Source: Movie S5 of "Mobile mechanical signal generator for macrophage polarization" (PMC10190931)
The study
The authors make hollow, superparamagnetic iron oxide nanoparticles (about 225 nm) that link into flexible chain-like "self-assembled microrobots" (SMRs) in a rotating magnetic field made by a five-coil generator. They study how the chains move and whether the mechanical signals they generate affect macrophages. The macrophages in the study are the mouse line RAW 264.7; the line is not restated for this movie.

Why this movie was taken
It belongs to the motion-control part, where an SMR is operated close to a single target macrophage. The field rotates at 2 Hz; its direction and plane of rotation (x–z or x–y, the latter also used at this target cell) are set by the operator. Single panel, greyscale light microscopy; no fluorescent marker is mentioned, so no colour reports anything. SMRs in the study average about 9.45 µm long. The file opens with a text card. No labels mark the SMR or the macrophage in the frame shown. No clock is printed and the frame interval is not given. Scale bar 10 µm.

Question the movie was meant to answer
How does a magnetically controlled SMR move relative to a chosen macrophage, and in what manner, under a 2 Hz rotating field?

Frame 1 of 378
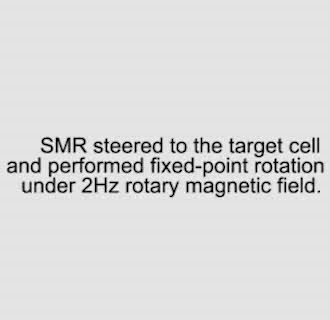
The system pairs a living macrophage, probably of the mouse RAW 264.7 line used in this study, with a chain of hollow superparamagnetic iron oxide nanoparticles. The particles keep almost no magnetization without a field; once magnetized, they attract one another end to end into a flexible microrobot averaging about 9.45 µm, roughly the width of a macrophage. A rotating field drags the chain's induced dipole around with it. When the field turns in a vertical plane, the chain should tumble along a nearby surface, because drag near that surface converts rotation into travel; when it turns in the horizontal plane, the chain should spin in place.

Macrophages are adherent, phagocytic cells. In other work they sense force through integrins, the actin cortex and mechanosensitive channels such as Piezo1, so a chain spinning beside one could shear or tap its membrane. The movie tests delivery and control of that stimulus; without a reporter, it cannot show signalling inside the cell.

Neither macrophage nor microrobot is visible yet, so their starting state is unknown. The opening card only states the authors' claim: steering to the target cell, then fixed-point rotation at 2 Hz. The coming frames must show whether the chain does both, and whether it actually touches the cell.

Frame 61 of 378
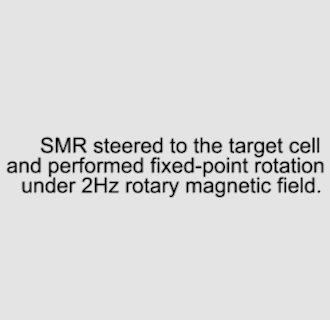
The macrophage and the microrobot have still not come into view: the authors' title card fills this whole interval, so nothing has been learned yet about the cell's shape, the chain's length or the distance between them. These frames are not a record of a resting cell or an idle chain, and they cannot count as an unstimulated baseline for the macrophage. Steering to the cell and rotation at a fixed point remain the authors' claims, still to be tested when the live recording begins.

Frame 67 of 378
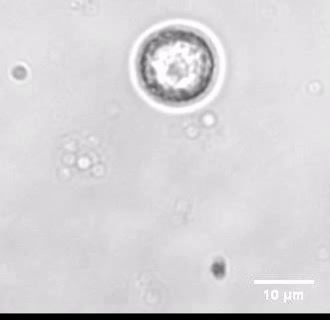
The target macrophage is now in view, rounded up about 12 µm across, with a smooth edge and no spread lamella or ruffles. Cortical tension is probably holding it nearly spherical, as in macrophages that are newly plated or weakly attached. That matters for the stimulus: a loosely held cell might be pushed or rolled by a chain rather than deformed. Its granular periphery fits a vesicle-rich cytoplasm, but one still view cannot establish viability.

The likeliest microrobot is the dense, dark body about 28 µm from the cell's edge, since packed iron oxide blocks light strongly. It spans only about 3 µm, far less than the average chain, so it may be a chain standing nearly end-on during vertical rotation, or simply a short aggregate. The paler round body on the macrophage's other side is a weaker candidate. Nothing dark touches the macrophage yet, and this first live view shows no motion, so steering remains untested.

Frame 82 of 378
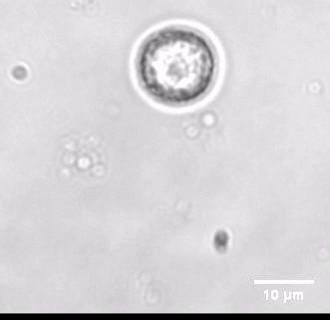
The microrobot is now travelling toward the macrophage: the dark body advances about 4.7 µm, leaving roughly 24 µm to the cell's edge. The paler round body and surrounding particles stay put, so the paler one drops out as a candidate and bulk flow or stage drift cannot explain the motion. A directed magnetic drive is the likely cause.

The chain moves unevenly, creeping at first and then covering about half the distance at the end. Its outline meanwhile passes through three regular cycles, from elongated along the path to nearly round and back, one about every five frames. That fits a chain tumbling end over end in a vertical plane, each cycle probably half a turn, with drag near the surface turning rotation into travel. A steady gradient pull alone should not produce this rhythm. The outline never nears 9 µm, so this chain may be shorter than average.

The macrophage neither moves nor changes shape, as expected with the chain still two cell diameters away.

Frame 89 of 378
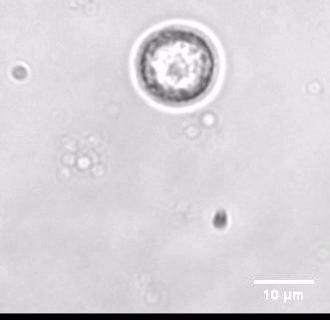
The microrobot keeps walking toward the macrophage, gaining about 3.6 µm and closing the gap to roughly 20 µm. It alternates stalls and strides: it creeps about 1 µm while its outline shrinks from about 4 µm to a nearly round 3 µm and lengthens again, then covers most of the distance as it passes its longest outline and shortens. Linking pace to outline strengthens the case for tumbling in a vertical plane, although the unknown frame interval prevents matching this rhythm to 2 Hz. A rod pivoting without slip should move fastest when upright, so the slow rounded phase suggests it slips, probably as drag against the surface varies with tilt.

At over 2 µm wide, about ten particle diameters, the body is probably a short bundle rather than a single-file chain, though blur adds to its width.

Its straight course would graze the macrophage's flank unless steered. The macrophage stays rounded and still, still untouched.

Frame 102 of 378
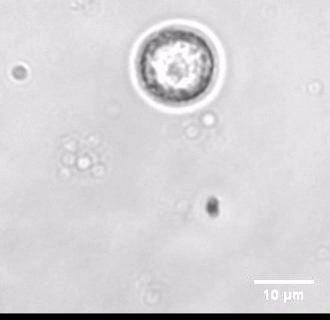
The microrobot keeps walking toward the macrophage with a shorter stride, gaining only about 2.4 µm and leaving roughly 18 µm to the cell's edge. Per recorded frame, that is less than half its previous pace.

Its outline alternates about three times between 4 µm long and a nearly round 2.7 µm, advancing about 0.8–0.9 µm per cycle, mostly as it shortens. The cycles still take about five frames each, so the chain turns as fast as before and only its stride has shrunk. If each cycle is half a turn, a rod this long pivoting without slip would advance at least its own length, so the chain probably slips for most of each turn. Weaker contact with the surface, perhaps from riding slightly higher, could explain the slowdown.

The chain also slides about 1.3 µm sideways, which swings its path inward so that it now leads across the macrophage's near side rather than past its outer flank. This could be a correction by the operator or simply uneven grip. The macrophage remains rounded, stationary and untouched.

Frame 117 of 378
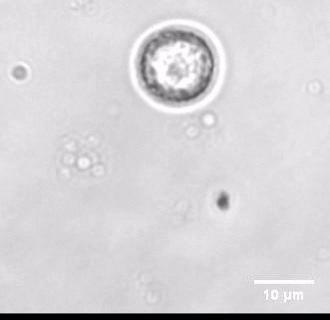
The microrobot has veered sideways, so its travel no longer brings it much nearer the macrophage: it moves about 2 µm, but the gap stays near 18 µm. It first slips more than 1 µm outward, undoing its earlier inward drift with no net forward gain, then advances about 1 µm again.

The outline keeps alternating between elongated and nearly round at the same rhythm throughout, three times in all. Tumbling therefore continues, but its link to forward travel fails for a while. Turning the rotation plane toward the new heading should swing the chain's long axis with it, yet that axis still points roughly toward the macrophage's side. A tilted rotation plane, adding some rolling about the long axis, is one explanation; uneven contact with the surface is another. Neighbouring particles stay put, arguing against bulk flow.

The present course would miss the macrophage altogether, so precise targeting is not yet shown. The macrophage remains rounded, still and untouched.

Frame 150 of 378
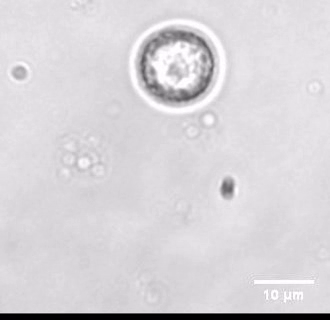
The microrobot backs away from the macrophage before resuming its approach, so the drive can fail or reverse. It drifts about 1 µm outward and back while retreating about 1.2 µm, then advances roughly 3.3 µm with growing strides, leaving a gap of about 16 µm.

All this time the chain keeps tumbling: its outline shortens to nearly round and lengthens to about 4 µm seven times, at the same rhythm during retreat and advance. Travel, not turning, is what changes. The operator may have reversed the rotation, which would leave the rhythm unaltered, or changed its plane. Lost traction with a weak field gradient is another possibility, as the chain looks paler when compact, hinting that it lifts out of focus. Neighbouring particles stay put, so flow did not carry it back.

Its long axis and latest travel now line up again, fitting recovered traction. The course runs alongside the macrophage and would still miss it. The macrophage remains round, still and untouched.

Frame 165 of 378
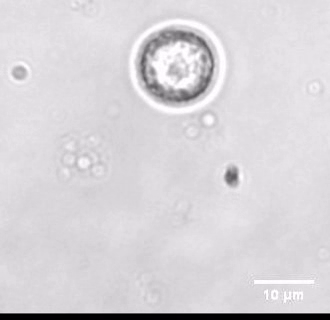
The microrobot keeps turning but mostly loses its grip on forward travel, then recovers it in one stride. Its outline alternates three times between about 4 µm long and a nearly round, paler 2.8 µm, yet it only wanders: about 1 µm obliquely forward, then more than 1 µm back toward its other side with a slight retreat. It then advances about 2 µm as it lengthens, closing the gap to roughly 14.5 µm.

Regular rounding without progress shows that rotation alone does not set speed; coupling to the surface probably does. The paler compact phase still hints that the chain tilts or lifts out of focus. Operator adjustments of the rotation plane could also cause the sideways steps, though the long axis barely turns. Neighbouring particles stay put, so flow is unlikely.

Continuing its latest stride would carry it past the macrophage's flank by about 2–3 µm. The macrophage remains round, still and untouched.

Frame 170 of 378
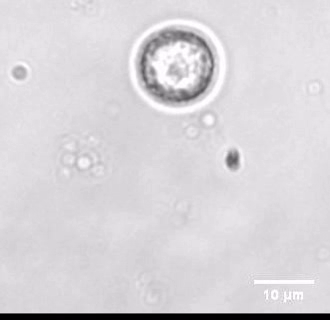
The microrobot regains traction and strides toward the macrophage, advancing about 2.7 µm almost straight ahead and closing the gap to roughly 12 µm. It first stalls while elongated, then gains about 0.9 µm as it shortens to a nearly round 2.6 µm. It pauses as it starts to lengthen, then takes two strides of 0.8–1 µm near its full length of about 3.7 µm.

This takes a single shape cycle of the usual five frames, so the chain is not turning faster. It matches the best cycles early in the walk and covers about three times the distance of the slow ones that followed. If the cycle is one half-turn, slip has fallen, probably because drag against the surface is stronger again.

The chain has not turned toward the macrophage: its heading still clears the flank by about 3 µm. The small bodies beside the cell stay put, and the macrophage remains round, still and untouched.

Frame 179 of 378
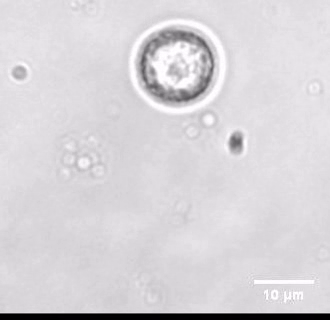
The microrobot keeps tumbling toward the macrophage but drifts outward, so its path now points further past the cell. It gains about 2.9 µm over two shape cycles, cutting the gap to roughly 10 µm. After a brief stall it rounds up, then creeps forward about 1.5 µm as it lengthens. It slips back slightly as it shrinks again to a nearly round 2.8 µm, then makes its longest stride, more than 1 µm, as it lengthens to about 4 µm.

The best gain therefore comes as the chain lengthens, probably swinging down onto the surface. Some earlier cycles advanced mostly as it shortened, so traction is not tied to one phase of the turn; the chain's height above the surface could shift it.

The outward drift fits a slight turn of the rotation plane by the operator or uneven surface drag; flow is unlikely because the small bodies beside the cell stay put. Extended, this course clears the macrophage by 5–6 µm. The cell remains round, still and untouched.

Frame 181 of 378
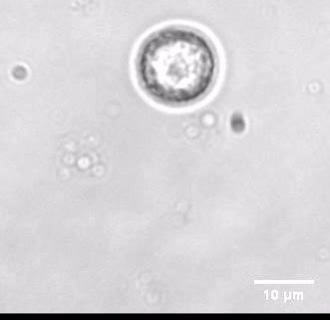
The microrobot makes its fastest run so far, taking two strides of about 1.9 and 1.4 µm without a stall and bringing its centre to roughly 7.5 µm from the macrophage's edge. It stays elongated as it shortens slightly from about 4 µm, and its leading end turns paler, probably as it tilts out of focus. The turning rhythm does not break, so a skipped turn is unlikely. A stubby body rolling end over end without slip would advance about its length plus its width, some 6 µm, per half-turn. This run keeps up with that limit, so the chain probably grips the surface well; an added gradient pull is possible.

The chain keeps its outward course, which would pass the macrophage by nearly 5 µm, so it is coming alongside the cell rather than into it. A small body only about 5 µm from the chain does not budge, so the chain's flow there is weak or that body is stuck down. The macrophage stays round, still and untouched, with no sign that the flow deforms it.

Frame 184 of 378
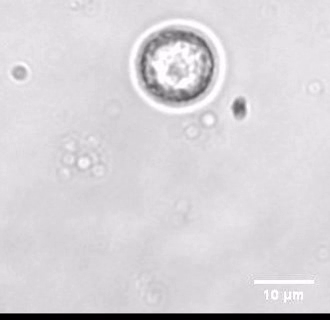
The microrobot completes another tumbling stride along the macrophage's flank, then nearly stops. It first gains about 1.9 µm while shortening to a paler, nearly round 2.9 µm, then adds about 0.7 µm, partly outward, as it lengthens again, and barely moves as it reaches roughly 3.9 µm and darkens. Rounding and paling fit the chain tilting upright and out of focus, and darkening fits it lying back in the focal plane. Because it has stalled while elongated before, this halt need not mean the operator has switched to fixed-point rotation; an end that stays put while the long axis sweeps horizontally would show that.

The chain's centre is now about 6.4 µm from the macrophage's edge, so there is no contact. At 2 Hz, the flow from so short a chain should fade steeply over that gap, so any shear on the cell is probably weak. Consistent with that, the small body the chain has just passed stays put, and the macrophage remains round and still.

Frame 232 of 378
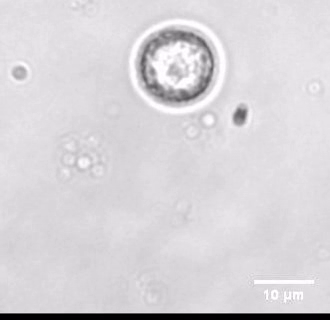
The microrobot stops walking and lingers beside the macrophage, and its way of turning changes. It first edges in to about 5.6 µm from the cell's edge, its closest so far, then backs off to roughly 7 µm, wandering within about 2 µm. The previous halt therefore lasted, consistent with the operator ending the steered run.

Fixed-point rotation is not shown. The outline no longer becomes nearly round, so full end-over-end tumbling has ended or weakened. Instead the long axis rocks up to about 20° to either side, often reversing between successive frames, and never passes through crosswise. While walking, each half-turn took about five frames, so whole horizontal turns at that rate would be plain. Incomplete rotation or a tilted field plane could cause rocking, and the moderately shorter outlines suggest the chain still tips. Its changing paired dark lobes favour a compact bundle over a single-file chain.

The small bodies nearby stay put and the macrophage remains round, with no contact. Any stimulus here would have to travel through the fluid, and no mechanical response is visible.

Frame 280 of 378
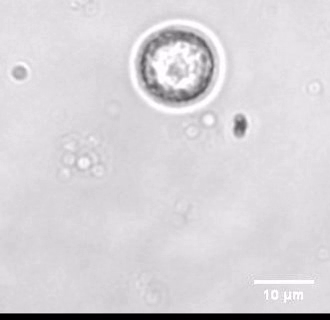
The microrobot stays beside the macrophage but loses its position. It first edges forward about 1 µm, then backs up 2.5–3 µm along its approach path, leaving its centre roughly 8 µm from the cell's edge. The chain hovers with a slow backward drift rather than turning at a fixed point.

A chain turning in a slightly tilted plane would meet uneven drag near the surface and could roll or tip backward. A weak field gradient is another possibility; flow is unlikely, because the small bodies beside the cell stay put.

Horizontal spinning does not occur here. The long axis stays within about 20° of the approach line in every frame, and the outline shortens only to about 3.3 µm, hinting at tipping. The chain's appearance nevertheless repeats about every five frames, the rhythm of its walk, so the rotating field probably still drives it, perhaps partly as rolling about its long axis.

The macrophage keeps its round outline and granular rim, showing no visible response to a chain that never touches it.

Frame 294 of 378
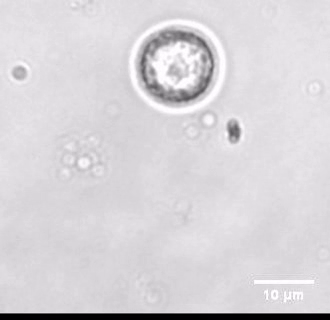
The microrobot keeps turning beside the macrophage but does not stay at a fixed point: it slips about 1.4 µm obliquely, roughly 1 µm toward the macrophage's side and nearly as far back along its approach. Most of this comes in the middle of the interval, and because the path skirts the cell, the gap stays near 8 µm.

Its outline alternates between about 4.2 and 3.7 µm with the five-frame rhythm of the earlier walk, so the field probably still drives it. It never becomes nearly round as it did while walking, and its long axis rocks by no more than about 10°, never turning crosswise in any frame. Neither full tumbling nor horizontal rotation fits. A rotation plane turned so that the chain mostly rolls about its long axis could explain both the steady axis and the sideways push; uneven drag could contribute.

The small body now less than 5 µm from the chain's centre does not move, arguing against strong local flow unless it is stuck down. The macrophage's outline and granular rim are unchanged.

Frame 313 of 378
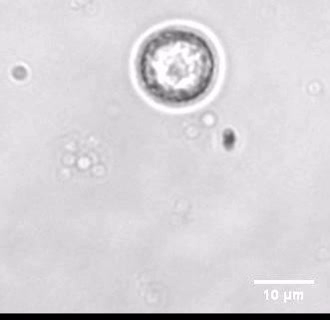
The microrobot keeps losing position beside the macrophage, now by a back-and-forth route. It slips about 1.2 µm back along its approach, recovers roughly 0.7 µm and pauses. It then steps about 1 µm obliquely backward toward the cell's side, leaving a gap of nearly 9 µm.

The partial recovery argues against a steady field gradient acting alone. A chain turning in a slightly tilted plane, with changing grip on the surface, could step both ways yet drift backward; Brownian jostling of so small a bundle may add to the wandering. The outline varies only between about 4.2 and 3.6 µm and the long axis stays within several degrees of the approach line in every frame, so the chain is not making horizontal turns.

Since its closest pass at about 5.6 µm, the chain has retreated some 3 µm, so any fluid stimulus should be weakening. The macrophage remains round, its rim unchanged, and the small bodies near it stay put.

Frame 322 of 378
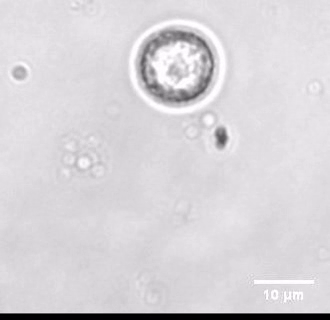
The microrobot slides sideways beside the macrophage, reversing part of its earlier retreat: it drifts about 1.3 µm, mostly across its own long axis, and the gap to the cell falls from nearly 9 to about 8 µm. The sideways drift is gradual and greatest in the later part, while the chain wavers by only about 0.3–0.4 µm along its axis.

End-over-end tumbling carries a chain along its length, so this crosswise motion points to something else. Rolling about the long axis, with the rotation plane turned across the approach, is the best candidate, since the chain's appearance still repeats with the five-frame rhythm; operator correction by other means or a weak gradient is possible. The outline varies only between about 3.6 and 4.3 µm and the axis stays within about 5° of its line in every frame, so there are no horizontal turns.

The nearest small body, now less than 4 µm from the chain's centre, does not budge: either local flow is weak or it is stuck down. The macrophage remains round and untouched, its granular rim unchanged.

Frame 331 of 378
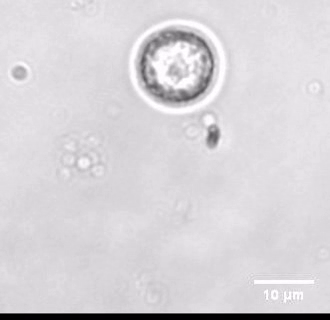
The microrobot keeps sliding sideways toward the macrophage's axis. It first edges about 0.6 µm forward, then moves about 1.4 µm mostly across its own length, and finally slips back about 0.5 µm. Its centre ends roughly 7 µm from the cell's edge. Crosswise drift in one direction over two intervals fits a sustained drive better than Brownian jostling: rolling under a tilted rotation plane, a weak field gradient or operator correction.

The chain shortens only briefly, to about 3.4 µm, and its axis rocks by some 15–20° without turning crosswise, so complete horizontal rotation at a fixed point is still not shown.

Its leading end now abuts the small body beside the macrophage in projection, their centres less than 3 µm apart. That body still does not move, so it is probably stuck down or lies at another height, making it a poor reporter of local flow. The macrophage stays round, with no direct contact or visible response.

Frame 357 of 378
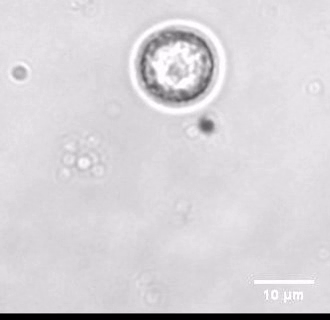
The microrobot begins true in-plane rotation beside the macrophage, then moves closer while still turning. It first slips back about 0.9 µm, lying along its approach as before. Midway through the interval its axis swings past crosswise and keeps going in one direction, through about three half-turns, each taking roughly five frames. That is the rhythm of the earlier tumbling, so the same rotating drive probably now acts in a nearly horizontal plane, as expected if the operator changed the field plane.

The outline stays at about 3.3–3.9 µm while it sweeps, somewhat shorter than the 4.2 µm it reached when rocking, so the chain is probably tilted or precessing rather than lying flat. For the first two half-turns its centre stays within about 1 µm. It then advances about 2 µm without ceasing to turn, and its centre comes to roughly 5 µm from the cell's edge, its closest yet. Rotation at a fixed point is therefore only approximate.

The chain now covers the brighter small body beside the cell in projection, so whether that body moved is unknown; its paler neighbour stays put. A gap still separates chain and macrophage, and the cell stays round with its rim unchanged.

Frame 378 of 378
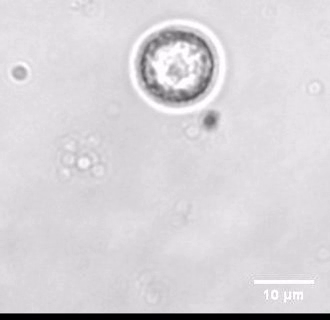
The microrobot now rotates close to a fixed point beside the macrophage. Its axis sweeps steadily in one direction through about four more half-turns, roughly two full turns, still taking about five frames per half-turn. It first edges in by about 1 µm, until its centre is roughly 4 µm from the macrophage's edge, then hovers there, wandering within about 1 µm around a gap of 4–5 µm.

The constant rhythm fits a chain whose induced dipole stays locked to the rotating field. If it makes one turn per field cycle at 2 Hz, a frame lasts about 0.05 s and the whole live recording about 16 s; without a clock, this cannot be checked independently. The outline stays short, at about 3.1–3.8 µm, and looks blurred, so the chain is probably still tilted rather than spinning flat.

The chain covers the brighter small body for most of this time, so that body's fate is uncertain, while its paler neighbour stays put. The macrophage stays round, its rim unchanged, and clear space of about 2–3 µm remains. Any stimulus would have to reach the cell through the fluid, and no cellular response is visible.

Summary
A rotating field magnetizes packed iron oxide particles and turns the microrobot. Drag near a surface probably converts end-over-end tumbling into travel. Without a clock, frame numbers stand in for times.

The title card gives way to live recording at frame 67, with the dark body about 28 µm from a rounded macrophage. Through frame 184 it approaches to about 6.4 µm. It alternates between roughly 4 µm long and nearly round once every 4.8 frames or so, without a break, although its travel includes stalls, a sideways slip and a brief retreat. From about frames 184 to 342 it lingers about 6–9 µm away, rocking and drifting but never turning crosswise. From about frame 343 its axis sweeps steadily round in one direction, through about seven half-turns by the end, again about 4.9 frames each. While turning, it moves in to about 4–5 µm from the cell's edge. The macrophage stays round throughout, without visible contact or response.

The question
Largely answered. Frames 67–184 show a directed approach while nearby particles stay put, and the regular rounding and lengthening strongly supports tumbling. The approach first brings the chain alongside the cell, and only the last frames bring it close, so control is real but uneven.

Approximate fixed-point rotation is shown, but only late. From frame 343 the chain completes about three and a half turns. Its centre wanders within about 1 µm for two spells, separated by an advance of 2–3 µm. Its outline is shortened, so the rotation is probably tilted rather than flat.

Tumbling and spinning share one rhythm, as expected if both follow the same field frequency. If the chain turns once per 2 Hz cycle, the live recording lasts about 16 s. Without frame timing, 2 Hz itself cannot be checked. Operator commands are not shown, so deliberate steering cannot be fully separated from drift.

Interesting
First, the macrophage's granule pattern barely changes from frame 67 to 378. A recording of only about 16 s may be enough to explain this, though an inactive, chilled or dead cell is not excluded. I am fairly sure of the stillness but not its cause. Longer timed imaging at 37 °C with a viability dye and labelled lysosomes would test this.

Second, between tumbling and spinning the chain shows a third behaviour. From about frame 280 to 342 its axis hardly turns, its appearance repeats about every five frames, and it slides nearly 5 µm across its own length toward the macrophage's side. It may be rolling about its long axis; rotating fields roll other colloidal assemblies along surfaces (PMC4725760). This is a guess of moderate confidence, since a field gradient could also push it. Recorded field vectors and a chain with one marked side would test it.

Third, shape cycles with a nearly constant period move the chain by very different distances, from a slight retreat to about 6 µm. Skipped turns cannot explain this, so changing surface grip, a change in the field plane or an added pull must. The mechanical dose to a cell could be equally unpredictable. High-speed imaging with tracer beads and macrophage calcium imaging would link rotation to flow and response.

